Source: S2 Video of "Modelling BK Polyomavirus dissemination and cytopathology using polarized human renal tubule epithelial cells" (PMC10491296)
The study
The authors grow primary human renal proximal tubule epithelial cells (RPTECs) on permeable, collagen-coated culture inserts so that they become polarized, and use this model to study how BK polyomavirus enters and leaves the cells and how infection affects the cells and the cell layer.

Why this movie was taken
It is the mock-infected (no virus) control for a matching movie of BK polyomavirus-infected cells. Live RPTECs on a Falcon insert (1.0 µm pores) were filmed on an automated widefield microscope (5x objective, 2x tube lens) at 37°C. Single panel: greyscale transmitted-light image of the cell layer (exact contrast method not stated for this movie), with CellTox dye in green. CellTox cannot cross an intact plasma membrane, so green marks nuclei of permeabilized cells. One image every 30 min; the printed clock runs from 5.0 to 120.5 h post-infection (hpi, here after mock infection). Scale bar 50 µm.

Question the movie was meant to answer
Without virus, does the number of permeabilized cells change over about five days, and does the appearance of the cell layer change?

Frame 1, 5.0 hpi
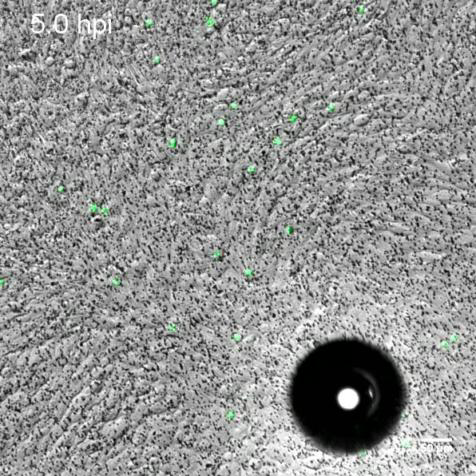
These human proximal tubule cells form a living barrier: in the kidney, a single layer sealed by tight junctions separates the tubule lumen from the blood side, with microvilli and transporters sorted to the apical face and ion pumps to the basolateral face. On a porous insert, medium reaches both faces, which lets the cells build and keep this polarity. BK polyomavirus replicates in the nucleus of such cells, and its release is often linked to lysis. This mock-infected layer shows how much membrane failure occurs without virus, because CellTox reaches DNA only where the plasma membrane has given way.

At 5 h, the epithelium looks confluent, with no evident gaps and with neighbouring cells aligned in gently curving streams, as crowded epithelia often do. Individual borders are hard to follow because dark specks, probably the filter's pores, overlie the cell relief; junctions and polarity cannot be judged here. Roughly 25 nuclei are CellTox-positive, a small minority scattered singly or in pairs rather than spreading from one lesion. They probably reflect ordinary turnover or handling damage, and some may be dead cells already shed onto the layer. The large dark disc, probably an air bubble, hides the cells there, so it should not be read as a hole in the epithelium.

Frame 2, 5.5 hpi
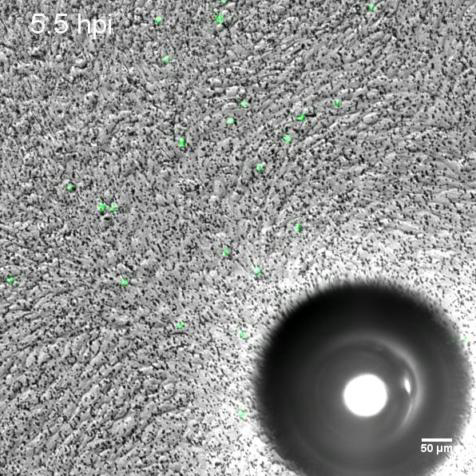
The epithelium holds steady over this half hour: no cell visibly loses membrane integrity, and the cells keep their streaming alignment without any gap opening. The CellTox-positive nuclei from 5.0 h can be matched one for one outside the dark disc. All have moved by about the same small amount, which means the insert or stage shifted rather than the cells migrating. Because their spacing is preserved, these dead cells are probably still lodged in the layer or stuck to its surface rather than floating free. Their signal persists because the dye stays bound to DNA once the membrane has failed.

The disc has nearly doubled in width, which supports its being a gas bubble, probably growing as the medium warms and releases dissolved gas. It now covers several positive nuclei, so their absence is not clearance or recovery, and the cells beneath it cannot be assessed.

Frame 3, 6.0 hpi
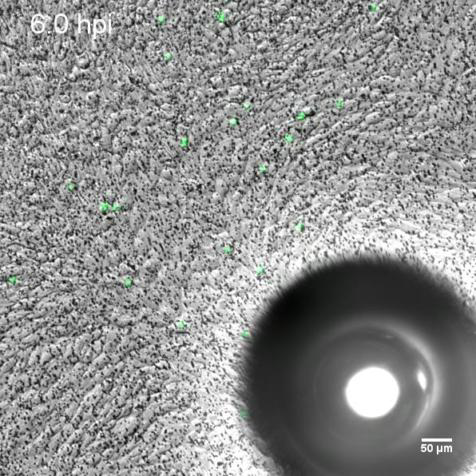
The epithelium keeps its membranes intact through a second half hour: no new CellTox-positive nucleus appears in the visible area, and the cells hold their streaming alignment with no gap opening. With no additions since 5.0 h, the labelled cells look more like a stock of earlier deaths, probably from before filming, than the start of a spreading wave, although one hour is too short to measure a turnover rate. In other work on BK polyomavirus in these cells, progeny release takes days, so an infected layer would probably look similar this early.

The dead cells largely keep their spacing and again share a small drift. Differences of a few micrometres between them are too slight to show that the living neighbours are moving. One positive nucleus has passed out of view at the edge and another lies behind the still-enlarging bubble, so the slightly lower visible count is not clearance.

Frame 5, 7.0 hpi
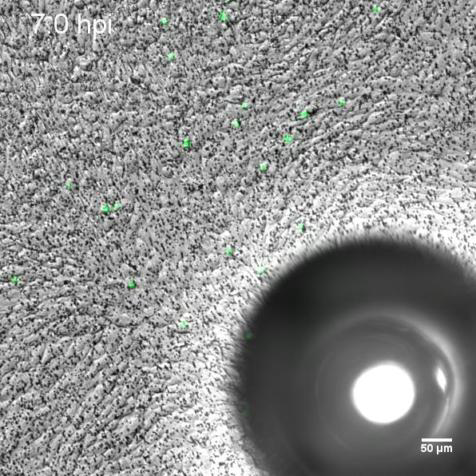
The epithelium loses no further cells to membrane failure in this hour: every CellTox-positive nucleus in the open area can be matched to an earlier one. The small signal now entering at the top edge, where a nucleus had drifted out of view, is probably that nucleus returning. The living cells keep their streams with no gap opening, so two hours without a visible new death fit low turnover in a resting layer.

The labelled nuclei no longer move quite as one. Most share a drift of a few micrometres, but a few, including one of a close pair in the upper streams, move roughly 5–8 µm relative to their neighbours, progressively over the hour. Dead cells cannot crawl, so living neighbours are probably jostling or squeezing them, as crowded epithelia often do; loosely attached corpses sliding on the surface would look the same. The still-growing bubble now hides or dims the nuclei at its edge.

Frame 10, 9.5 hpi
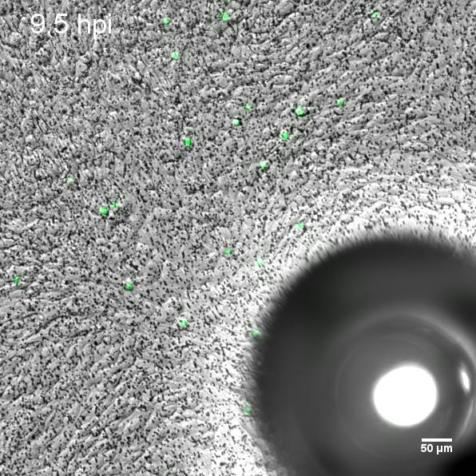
The epithelium remains intact while its cells rearrange slightly: no new CellTox-positive nucleus appears in the area that stays in view, and the streams persist with no gap opening. Two signals that look clearer beside the bubble are not fresh deaths. Both were already faintly visible through its rim at 7.0 h, and the bubble has since slid away from them, mostly after 8.5 h. That extends the visible death-free period to 4.5 h, still too short to give a turnover rate.

The labelled corpses now move in different directions, most by only a few micrometres but several by roughly 7–13 µm over 2.5 h, which a shared stage shift cannot explain. This strengthens the earlier idea that living neighbours are jostling them, probably by remodelling junctions and pulling through actomyosin while staying sealed. Loose corpses sliding on the apical surface remain possible, and apparent movement beside the bubble may be partly refraction.

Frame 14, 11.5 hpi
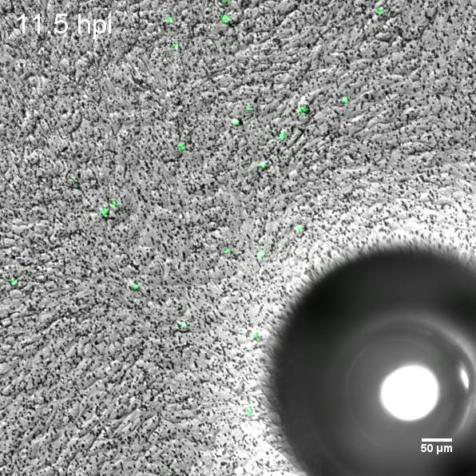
The epithelium keeps rearranging without visibly losing cells. Every CellTox-positive nucleus in the open area at 11.5 h matches an earlier one, and the signal at the top edge is probably the nucleus that drifted out of view before. The bubble is now shrinking, and the strip of layer it uncovers shows no newly labelled cells, so the visible death-free period reaches 6.5 h.

Local motion is clearer: several corpses stay within about 3 µm, while a few others travel roughly 11–16 µm in different directions, some mainly before 10.5 h and one mainly after. Three in the streams above the bubble shift 6–11 µm the same way, roughly along the cell alignment, while a nearby one slips slightly the opposite way. That pattern fits living neighbours sliding past one another in small groups and carrying dead cells along, probably by junction remodelling and actomyosin pulling. Loose surface corpses remain an alternative, since living cells cannot be followed individually. No gap opens.

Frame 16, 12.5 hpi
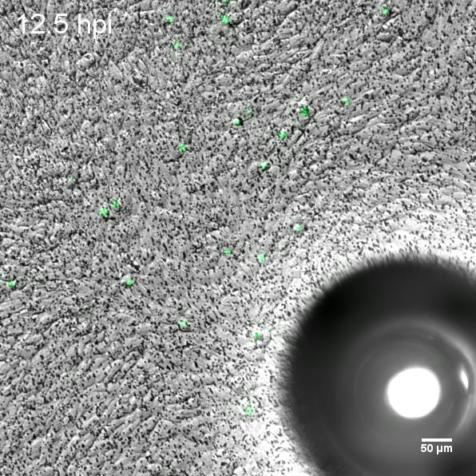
The epithelium stays sealed while local rearrangement continues. Every CellTox-positive nucleus in the open area matches an earlier one, and the strip uncovered by the shrinking bubble holds no labelled cell, so the visible death-free period reaches 7.5 h.

Motion is confined to a few places. One corpse left of the bubble travels about 13 µm, roughly a cell width, keeping its direction through both half hours, while the nearest labelled corpses, about 100 µm away, shift only 1–2 µm. Another near the top edge moves about 9 µm at a steady pace, and two others about 6 µm in different directions. Sustained travel argues against random jitter. It fits small groups of living neighbours exchanging junctions and dragging dead cells along, at a speed plausible for confluent epithelia in other work, though a loose corpse pushed over the apical surface would look similar.

One already faint nucleus in the upper streams dims further, perhaps from DNA breakdown or a focus change; it is too soon to call that clearance.

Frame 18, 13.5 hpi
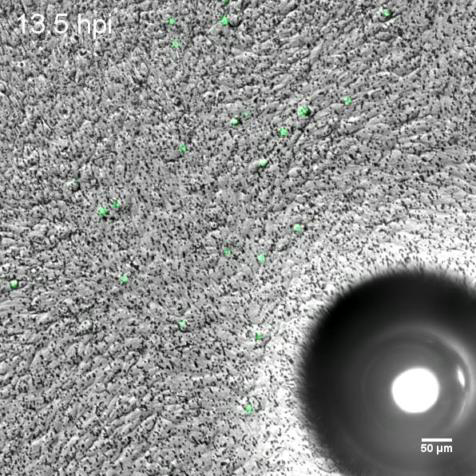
The epithelium keeps its membranes intact for another hour. Every CellTox-positive nucleus matches an earlier one, and the strip exposed by the shrinking bubble holds no labelled cell, so the visible death-free period reaches 8.5 h with no gap opening.

Most corpses shift only a few micrometres. One left of the bubble, probably the fast mover of the last note, travels another 9–10 µm, nearly all before 13.0 h, and then almost stops. Such stop-and-go travel could mean its neighbours finish a local exchange, or a loose corpse catches on the surface.

Two older corpses change form. A faint one above the close pair on the left moves about 8 µm while a rounded, light-catching body becomes distinct around it; the dead cell may be squeezed upward by living neighbours, although rotation or focus could also explain this. Another in the upper streams loses its bright cap after 13.0 h, perhaps a shed fragment. The dim upper nucleus stays faint but has not cleared.

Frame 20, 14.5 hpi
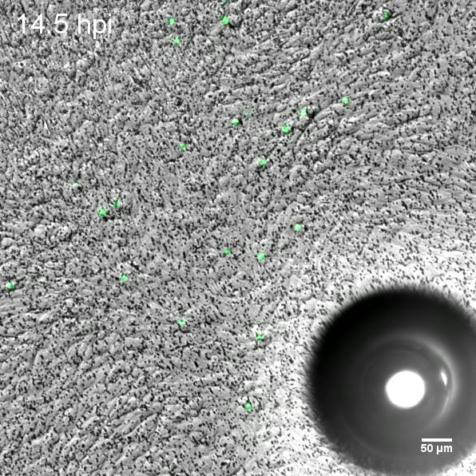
The epithelium goes another hour without a visible membrane failure: every CellTox-positive nucleus in the open area matches an earlier one, and the rim uncovered by the shrinking bubble holds none. The visible death-free period reaches 9.5 h, with no gap opening.

Rearrangement continues at a low level. Most corpses stay within about 3 µm, but one near the upper left and one in the upper streams shift roughly 6–7 µm. At the left edge, another moves about 5 µm, mostly after 14.0 h. This scattered, unsynchronised motion still fits local jostling by living neighbours, or loose corpses sliding.

The rounded, light-catching body around the faint left corpse is gone by 14.0 h while its weak labelled nucleus remains, having moved about 5 µm and then stopped. That does not support the dead cell being squeezed out whole. Most other distant corpses keep their highlights and the filter pores stay equally sharp, so a focus change is an unlikely cause; the body may have flattened, turned or been shed.

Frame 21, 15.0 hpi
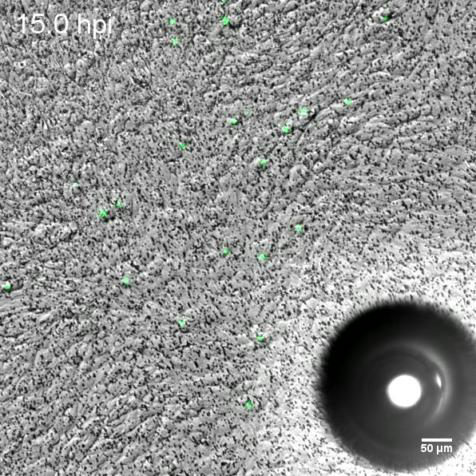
The epithelium passes another half hour without a visible membrane failure, so the death-free period in the open area reaches 10 h. All the CellTox-positive nuclei match earlier ones, the rim uncovered by the shrinking bubble holds none, and no gap opens. This still looks like a stable barrier carrying a stock of old corpses rather than one steadily losing cells.

The layer's low-level rearrangement continues. The corpse at the left edge moves about 6 µm more toward the edge, after starting to move around 14.0 h, so its travel is sustained rather than flicker; it may soon leave view, which would not be clearance. Most others shift 3 µm or less, and a few 4–5 µm. Two in the upper streams move about 3–4 µm in nearly opposite directions, too little to show on its own that living cells are shearing past each other. Jostling by neighbours and sliding of loose corpses both remain possible.

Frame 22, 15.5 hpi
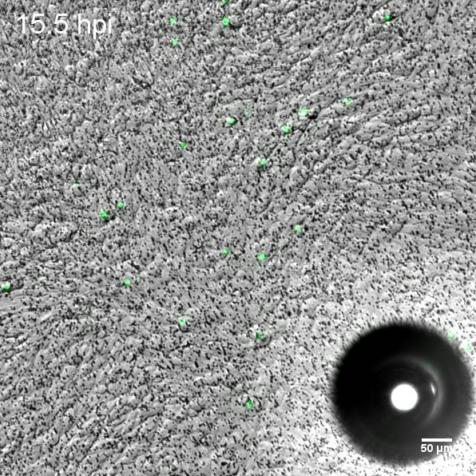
The epithelium keeps its membranes intact in the area already open: every CellTox-positive nucleus there matches an earlier one, taking the visible death-free period to 10.5 h. Two labelled nuclei do appear at the upper right rim of the shrinking bubble, but in a strip it has only just uncovered. They are most likely some of the corpses it covered around 5.5 h, although deaths beneath it cannot be excluded. The rest of the exposed rim shows cell relief and no evident gap, so the bubble has probably not stripped the layer there.

Rearrangement stays slight. Most corpses move 3 µm or less, while one of the close pair on the left, one in the upper streams and one near the upper right shift roughly 4–5 µm in differing directions. The left-edge corpse, which I expected might leave view, has slowed to about 2 µm, more stop-and-go motion that fits either jostling by living neighbours or a loose corpse catching on the surface.

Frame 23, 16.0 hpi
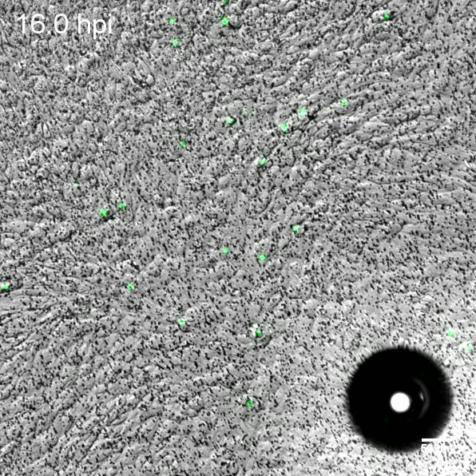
The epithelium again keeps its membranes intact in the open area: every CellTox-positive nucleus there matches an earlier one, extending the visible death-free period to 11 h. As the bubble shrinks by about a quarter in width, the layer it uncovers shows cell relief, no evident gap and no further labelled nuclei. The two at its upper right are now in the clear and stay side by side, which supports their being bodies the bubble had hidden, though when they died is unknown.

The fast-moving corpse left of the bubble reverses. It travels about 10 µm in half an hour, back toward where it lay near 12.0 h, while its nearest labelled neighbours, over 100 µm away, move 2 µm or less. An out-and-back trip argues against a completed neighbour exchange; living cells probably push it to and fro, or a loose corpse is rocking on the surface. One nearer the bubble and one in the upper streams also shift about 5–8 µm. The long-faint nucleus in the upper streams is now barely detectable, but focus could explain that.

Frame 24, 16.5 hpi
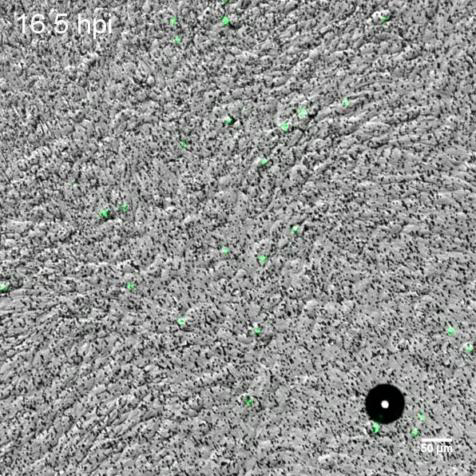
The epithelium keeps its membranes intact in the area that was already open. Every CellTox-positive nucleus there matches an earlier one, so the visible death-free period reaches 11.5 h. The bubble collapses to little more than a third of its former width, probably as its gas redissolves, and uncovers three more labelled nuclei near its lower edge. They are probably corpses it hid from about 5.5 h, since the visible total is back to about 26, close to the roughly 25 at the start. Deaths under the bubble cannot be strictly excluded.

The uncovered layer shows no evident gap and no dense patch of dead cells, which suggests the bubble did not kill or detach the cells beneath it on a large scale. Cell relief is weaker there than in the streams, so small defects could be missed. Elsewhere, most corpses move 3 µm or less and a few about 5–6 µm; the left-central burst does not continue at its earlier pace.

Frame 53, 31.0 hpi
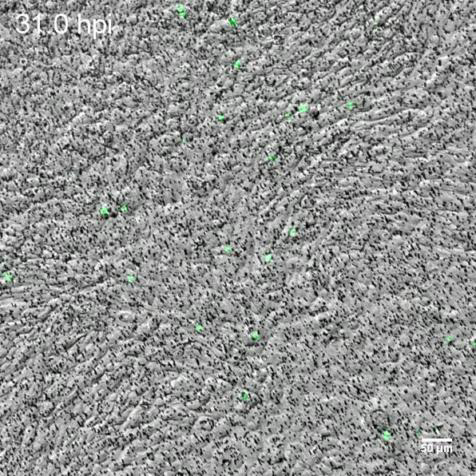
The epithelium probably loses its first cell within view. A CellTox-positive nucleus appears in the upper streams at 20.0 hpi, brightens within the next hour and is still there at 31.0 hpi. No labelled body lay within about 70 µm just before, so a drifting corpse is unlikely. No cluster or gap follows, so this looks like sporadic turnover without virus rather than spreading damage.

Labelled DNA is also fading. The faint left-hand nucleus is no longer detectable, one of a pair in the upper streams dims between 24.0 and 26.0 hpi, and the count slips to about 24. Nuclease breakdown, shedding or uptake by living neighbours could each explain this, as could focus, so membrane repair need not be invoked.

The bubble is gone by 19.0 hpi, leaving continuous cell relief and no evident gap. Measured against the fixed filter pores, most corpses shift only about 5–15 µm in 14.5 h and one below centre about 30 µm. Another near the top travels about 33 µm in a steady direction until it lies against an older corpse, their spacing closing from about 32 to 12 µm. Most of the layer shows no sustained flow, but some local movement persists for half a day.

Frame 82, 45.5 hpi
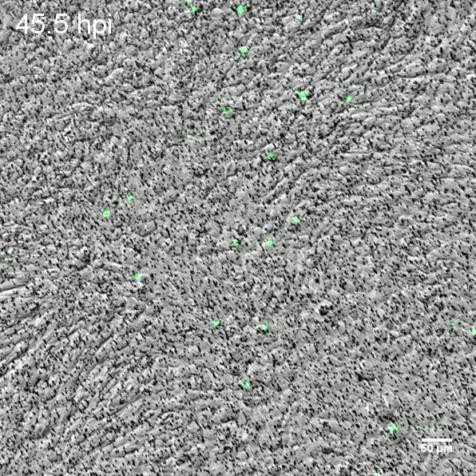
The epithelium remains intact while probably losing one more cell. A CellTox-positive nucleus appears near the top at 43.5 hpi, where no labelled body lay within about 80 µm half an hour earlier, and it is still there at 45.5 hpi. One at the bottom edge may have drifted in. The streams stay closed around the dead cells, with no gap.

Old labelled DNA keeps fading: the dimmed partner in the upper streams is no longer detectable and one near the right edge weakens, probably by nuclease breakdown, shedding or focus. The left-edge corpse largely slides out of view by 40.5 hpi, which is not clearance.

The whole field creeps about 22 µm toward the top, mostly between 35 and 43 hpi. The filter pores move with it, so the insert or stage drifted. Against the pores, many corpses instead move about 10–20 µm away from the top, and the one below centre continues by about 30 µm. The close pair on the left separates from about 33 to 48 µm, mostly before 38 hpi. Living neighbours probably carry these corpses, though loose ones could slide. Cells at lower left look longer and more parallel from about 40 hpi, perhaps from local stretching.

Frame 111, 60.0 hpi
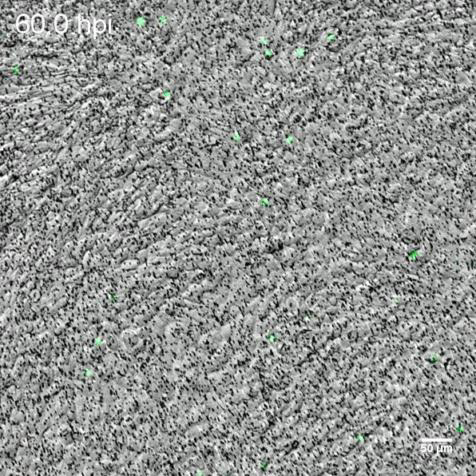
The epithelium stays closed but probably loses three cells. Beside an old corpse in the streams, a weak CellTox signal appears at 47.0 hpi and strengthens until it leaves view. Near another corpse, a dark rounded body visible since about 46.5 hpi gives way to a second labelled nucleus at 50.5 hpi. The old nucleus keeps its signal, so a neighbour probably rounded up before its membrane failed, rather than one nucleus splitting. A third nucleus appears at lower left at 59.5 hpi, about 80 µm from any earlier labelled body.

The field shifts about 310 µm: it creeps from 46.5 hpi, jumps about 50 µm by 51.0 and about 165 µm between 53.5 and 54.0, then stops. Filter pores and corpses jump together, with a slight rotation, so the insert moved and not the cells. Labelled nuclei entering from below are therefore not new deaths, and the left-edge corpse returns to view. The nucleus labelled near the top since 43.5 hpi passes out of view by about 49 hpi.

The left pair's spacing, which the shift cannot change, closes from about 48 to 37 µm, so its earlier separation was not a completed neighbour exchange.

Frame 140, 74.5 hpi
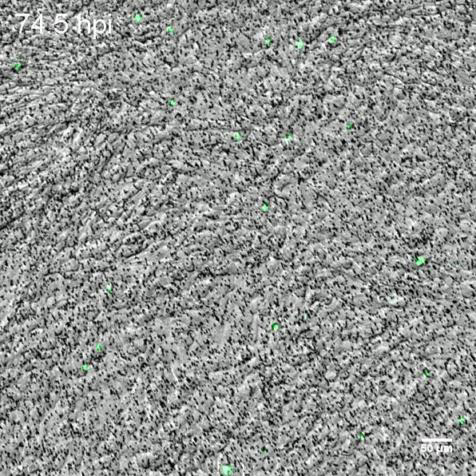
The epithelium stays closed with one probable new death in 14.5 h, so turnover without virus remains low. A CellTox-positive nucleus first shows on the right side of the upper layer at 60.5 hpi and persists, with no earlier labelled body within about 100 µm. Another, at the bottom edge from about 61.5 hpi and bright by 62.5, may instead have come from outside view.

In the close pair near the top, the nucleus labelled only at 50.5 hpi fades to barely visible by 67.5 and is gone by about 71 hpi. Some dead cells thus lose their signal within a day, by shedding, uptake or DNA breakdown. A corpse at upper left loses its light-catching surround while its nucleus stays labelled, perhaps as debris comes off.

The filter pores now hold still, so motion belongs to the layer. Corpses near the top rise about 13–20 µm while one at lower right goes about 31 µm the opposite way. The texture of living cells around corpses tends to move the same way, which supports a living sheet carrying them rather than corpses sliding loose. The left pair reopens from about 37 to 55 µm, while two at lower left draw together from about 52 to 40 µm. Cell relief sharpens in the upper-left streams, perhaps from reshaping.

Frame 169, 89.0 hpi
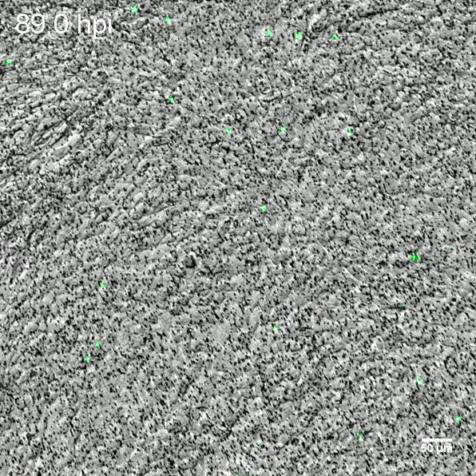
The epithelium passes these 14.5 h without a clear new membrane failure. Every CellTox-positive nucleus at 89.0 hpi matches an earlier one. The visible count drops from about 21 to 19, because a bright nucleus slides past the bottom edge around 84–86.5 hpi and a faint one nearby fades from detection, so only the faint one may be DNA breakdown or shedding.

Slow rearrangement continues: corpses near the top move about 12–16 µm mostly toward that edge, while several central ones barely move and one lower right goes about 15 µm the other way. The lower-left pair keeps closing, from about 40 to 30 µm, so its motion is sustained rather than back-and-forth. Living neighbours probably drive this.

Upper-left cells look more elongated and bundled, perhaps from local tension or crowding. A dark rounded body appears left of centre by 79.5 hpi and persists without CellTox: too long for ordinary mitotic rounding, so perhaps an intact cell bulging upward, or debris. No gap opens.

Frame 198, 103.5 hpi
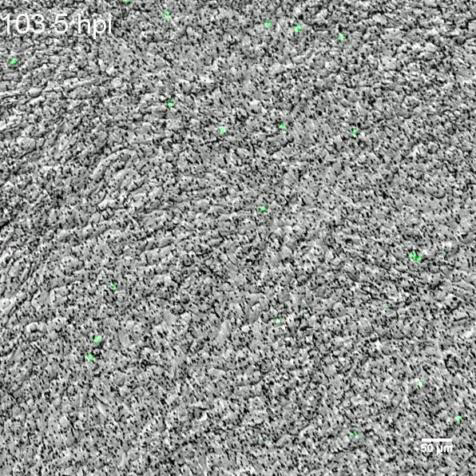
The epithelium loses no further cells to membrane failure over these 14.5 h: all 19 CellTox-positive nuclei match earlier ones, and no gap opens.

The living cells visibly change their arrangement. The elongated, bundled upper-left cells lose their strong ridges, mostly after 96 hpi, and by about 101 hpi a curved swirl of cells forms beside them, while relief sharpens toward the centre. The filter pores stay equally sharp, so reshaping is more likely than a focus change. Local tension has probably relaxed as the cells reorient, since crowded elongated epithelia elsewhere form such swirls. The bundling was therefore transient.

Corpses near the top move another 9–18 µm, mostly toward that edge, one left of centre goes about 16 µm rightward, and others barely move. The lower-left pair stops closing and holds near 30 µm.

The dark rounded body stays almost fixed relative to the filter and never labels. It is clear until about 102 hpi and much fainter at 103.5, with its outline still traceable, so it has dimmed rather than gone. A bulging cell flattening, or debris changing angle, would fit. An oval outline near the right edge does not move at all relative to the pores, so it probably belongs to the filter rather than to a cell.

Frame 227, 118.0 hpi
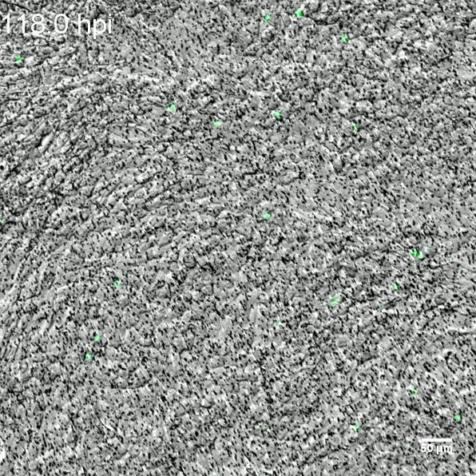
The epithelium loses probably two more cells, without opening a gap. A CellTox-positive nucleus appears right of centre between 111.0 and 113.0 hpi, and a weaker one about 100 µm away by 115.5. Both persist, with no earlier labelled body close enough to account for them. They fall where cell relief has sharpened since about 108.5, so local crowding or tension might contribute, but two deaths are too few to show a spreading focus. A signal at the left edge may have drifted in.

The visible count stays near 20 because two old corpses pass out of view at the top, which is not clearance. Some upper corpses move 13–24 µm, mostly that way, while one at lower right goes about 18 µm roughly opposite, so living neighbours probably still rearrange locally.

The upper-left swirl loses its curve by about 108.5 hpi and gives way to parallel, slanting rows, so it was transient. Its cells probably realigned with their neighbours, though focus may contribute.

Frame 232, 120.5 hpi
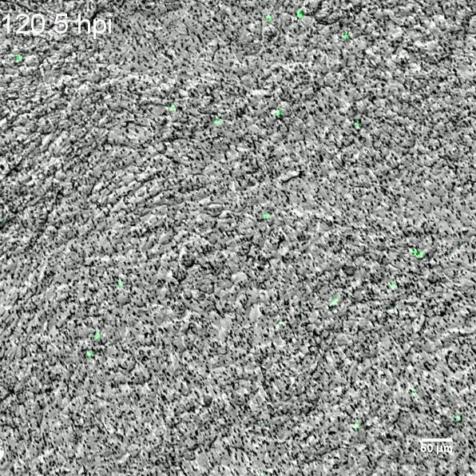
The epithelium reaches the end of filming still closed, with no new membrane failure in this interval. The 19 clear CellTox-positive nuclei match earlier ones, including the two recent deaths, while the left-edge signal becomes barely visible, possibly by drifting out. Most corpses move under about 4 µm and the fastest 5–6 µm, so only slow local rearrangement continues, and the parallel upper-left rows persist.

Left of centre, a dark rounded body darkens again from about 118.5 hpi, within roughly 12 µm of where one stood through 102 hpi, so it is probably the same structure. A rough dark patch beside it also darkens by 120 hpi but was already there at 118. Both remain unlabelled, and such persistence fits a bulging intact cell or trapped debris better than division.

Over five days, labelled nuclei fall slightly from about 25 to 20, but fading, departures and the field shift affect that count. About eight probable deaths appeared, without a spreading focus or gaps. Without virus, this layer therefore remodels while losing few cells, though stable appearance cannot prove that its junctions stay tight.

